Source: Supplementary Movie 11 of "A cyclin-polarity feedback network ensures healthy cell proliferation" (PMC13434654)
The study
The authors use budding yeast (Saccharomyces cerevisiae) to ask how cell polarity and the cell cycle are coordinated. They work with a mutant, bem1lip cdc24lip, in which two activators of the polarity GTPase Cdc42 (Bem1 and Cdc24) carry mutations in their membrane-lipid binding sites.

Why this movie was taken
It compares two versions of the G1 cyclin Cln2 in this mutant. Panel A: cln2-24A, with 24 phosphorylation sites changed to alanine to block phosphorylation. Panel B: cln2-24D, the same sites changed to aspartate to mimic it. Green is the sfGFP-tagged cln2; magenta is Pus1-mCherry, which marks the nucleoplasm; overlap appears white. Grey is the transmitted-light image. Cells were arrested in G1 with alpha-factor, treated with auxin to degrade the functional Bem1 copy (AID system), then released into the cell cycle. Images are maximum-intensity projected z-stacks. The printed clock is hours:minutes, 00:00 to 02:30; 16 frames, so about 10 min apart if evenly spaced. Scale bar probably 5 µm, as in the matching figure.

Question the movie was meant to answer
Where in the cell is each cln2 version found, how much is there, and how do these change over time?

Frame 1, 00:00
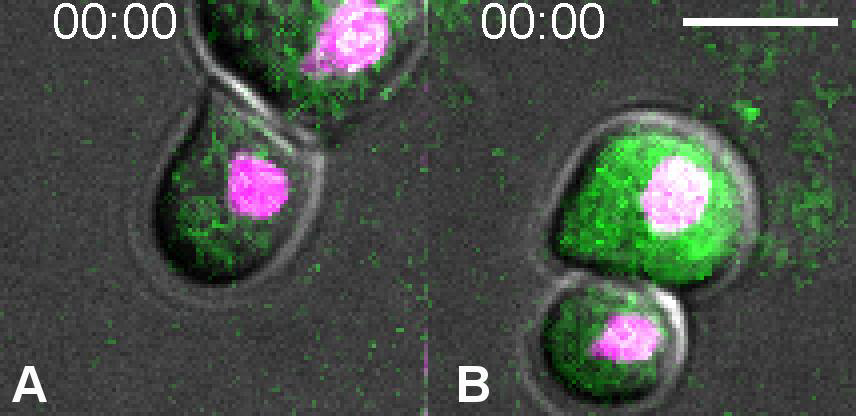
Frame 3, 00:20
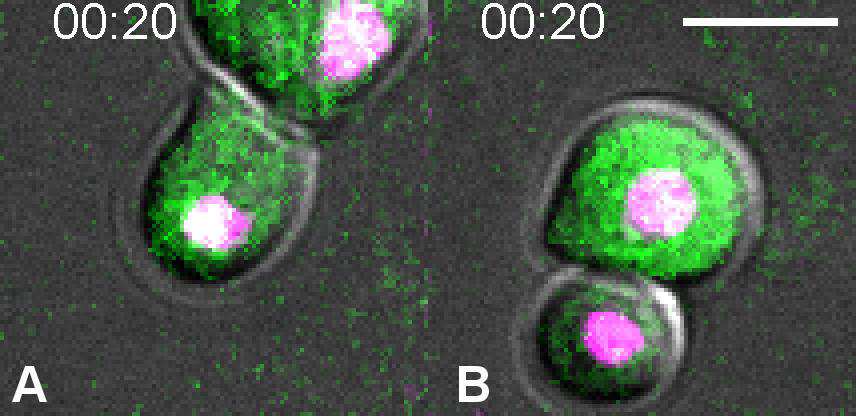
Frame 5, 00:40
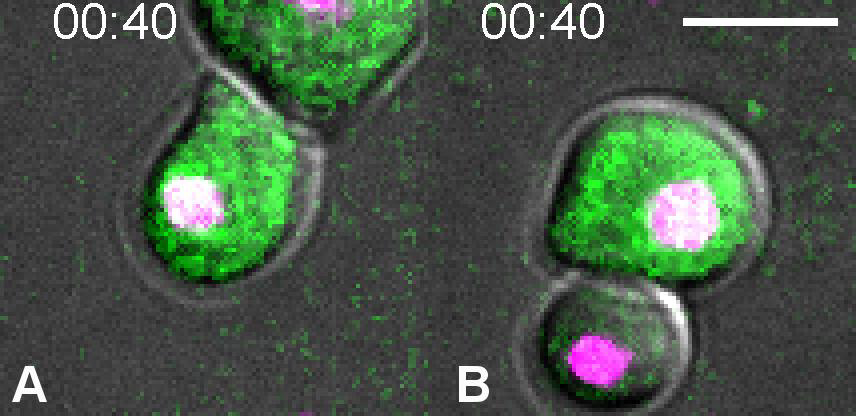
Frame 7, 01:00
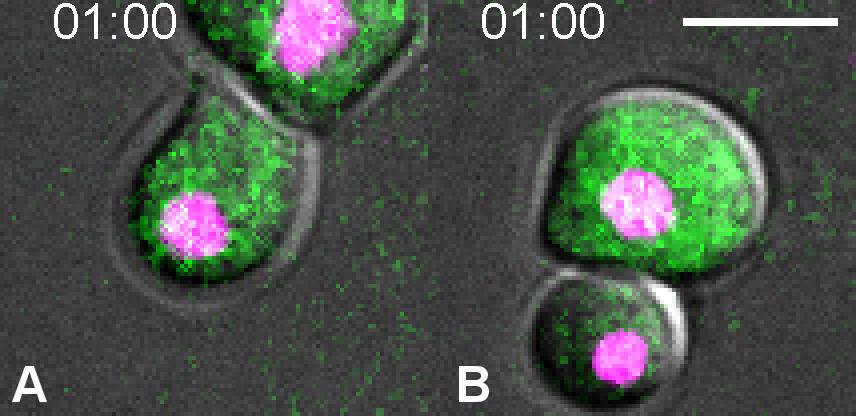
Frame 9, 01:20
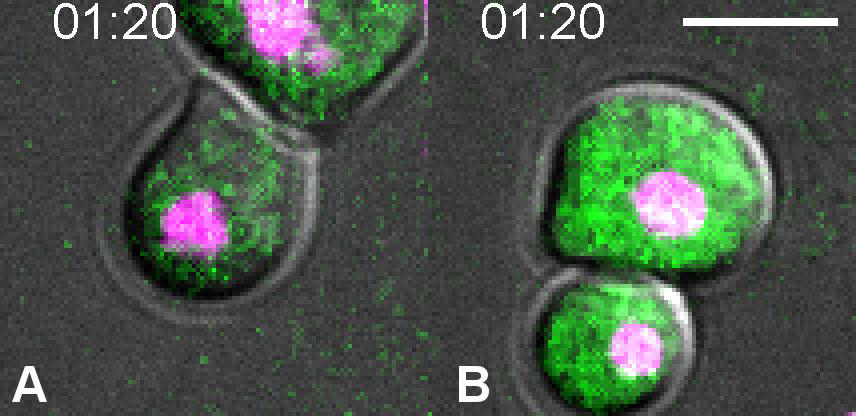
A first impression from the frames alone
Phospho-blocked cln2-24A makes a brief pulse, nuclear first, then disappears from both compartments together. Seen: cln2-24A is scarce at 00:10, concentrates over the nucleus at 00:20, fills the cytoplasm by 00:30-00:40, and falls in both compartments to a low level by about 01:20 without visible budding. Known: multisite phosphorylation normally targets Cln2 for SCF-Grr1, so blocking it would be expected to prolong the protein. Inference: either 24A is still degraded by a route independent of these sites, or nuclear 24A drives G1/S quickly so that CLN2 transcription shuts off early while slow decay and growth dilute the rest. The polarity defect therefore does not by itself impose cyclin persistence. One well-resolved cell is weak support.

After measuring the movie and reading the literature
Phospho-blocked cyclin pulse is already in paper
In polarity-defective yeast, one clearly visible cell shows the phospho-blocked cyclin brightest in the nucleus, peaking at about 30 minutes and fading from the whole cell; the paper already plots this pulse for 51 cells, and the altered cyclin keeps most of its known destruction sites, so its loss is no surprise.

What could not be tested comes first: nothing opened measures cln2-24A mRNA or half-life in the polarity mutant, so why its pulse ends is inference. The movie itself offers one well-resolved 24A cell; a second, cropped cell is too noisy to count.

G1 cyclin Cln2 is normally made in a short burst and destroyed quickly. In the bem1lip cdc24lip mutant, normal Cln2 persists in cells that fail to bud. The first reader noticed that phospho-blocked 24A instead pulses and disappears.

The pulse is real in that cell. Nuclear signal rises from 54 at 00:10 to 173 and 191 at 00:20 and 00:30; cytoplasmic signal from 22 to 84 and 143. By 01:20 they are 55 and 44. Falls run in parallel, with display half-times of 23-29 min. Two phrases fail. 'Nuclear first' is not a proven sequence: both compartments rise in the same step and peak in the same frame, and half the nuclear pixels clip. 'Disappears' by 01:20 is too strong: 26-31% of peak remains.

The paper already contains the finding. Fig. 5c shows this case and Fig. 5d-f plots 51 cells: 24A peaks and declines while CLN2 and 24D in the same mutant keep rising, with nuclear enrichment peaking at 20 min. Blots agree, although 24A outlasts WT Cln2 at 75 min. 24A also pulses in BEM1 cells.

The puzzle rests on a premise that does not hold. The degron mutant 4T3S changes seven Cdk1 sites; 24A changes only two of them. Half-lives are 15 min for WT, 9 for 24A and 18 for 24D, against 56 min for 4T3S and 22 for WT in another shut-off. In Movie 13, 22A, which keeps all seven sites, fades in three of three cells after promoter shut-off, at roughly the rate of normal Cln2, with some bleaching mixed in; one 4T3S cell fades about half as fast. Continuing turnover is therefore expected. That Grr1 acts through the five remaining sites is inference, in line with earlier binding work.

Why the window is shorter than for normal Cln2 in this mutant stays open. CLN2 mRNA is higher than WT after 60 min there, and normal Cln2 is stabilised from 22 to 34 min; 24A may lack either effect. One unbudded 24A-NES cell that brightens hints that location matters, but published work finds nuclear Cln2 more stable. The reader's last inference, that the polarity defect does not by itself impose persistence, is supported by Fig. 5d and is close to the paper's own argument. Low interest.

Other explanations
1. Bleaching, focus or display scaling: for, one cell, clipped 8-bit z-projection, saturated Pus1; against, the pulse shape, and n=51 curves normalised to Pus1 for bleaching. Under 3% as main cause of the fall; clipping does weaken 'nuclear first'.
2. Growth dilution alone: growth looks modest by eye (not measured) while signal falls to about 30% in 50 min. Under 3%.
3. Degradation by a route independent of the known degron (e.g. nuclear Cdc4): Cdc4 binds Cdk-phosphorylated Cln2 but not 4T3S, and nuclear Cln2 is reported more stable. About 7%; not tested.
4. Earlier transcriptional decline as the main reason the 24A window is shorter than normal Cln2 in the same mutant: CLN2 mRNA in the lip mutant falls from about 0.28 at 30 min to 0.13 at 60 and 0.09 at 90, yet stays above WT (0.05, 0.03); Clb2 peaks earlier with 24A. About 50%; no 24A mRNA found. Alternative of similar standing: 24A escapes the stabilisation of Cln2 in the mutant (22 to 34 min). Both fit the best explanation.

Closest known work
PMC13434654 (source, opened): same construct and cell, n=51 curves, half-life in BEM1 cells. Not found there: 24A half-life or mRNA in the polarity mutant. Nothing in the observation is left as new.
PMC3405998 (opened): Cln2 turnover depends on Grr1 and Cdk-phosphorylated sites; 4T3S binds neither Grr1 nor Cdc4. Same degron logic; no 24A, no polarity mutant.
PMC5221467 (opened): Cln2 degradation by Grr1 and Cdc4; forcing Cln2 into the nucleus stabilises it. Differs: NLS fusion, no phospho-site mutant; it runs against simple nuclear destruction of 24A.
PMC2797597 (search result only): CLN1/2 positive feedback at Start.

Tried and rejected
'Nuclear first' as a time lag: not supported; both compartments rise in the same step and peak in the same frame, and the nucleus clips. Pus1 as an in-movie bleaching control: saturated. Absolute A against B levels: separate fields, not compared. Tracking failed or was unstable for Movie 14's small cell, one 22A cell late, and Movie 10 panel B; only early 22A frames are used. Rim-based cell width failed, so growth is unmeasured. Correction to my first version: the 56-min 4T3S value is from a dextrose shut-off, not MET25, and CLN2 mRNA in the mutant is elevated relative to WT rather than staying at its peak.

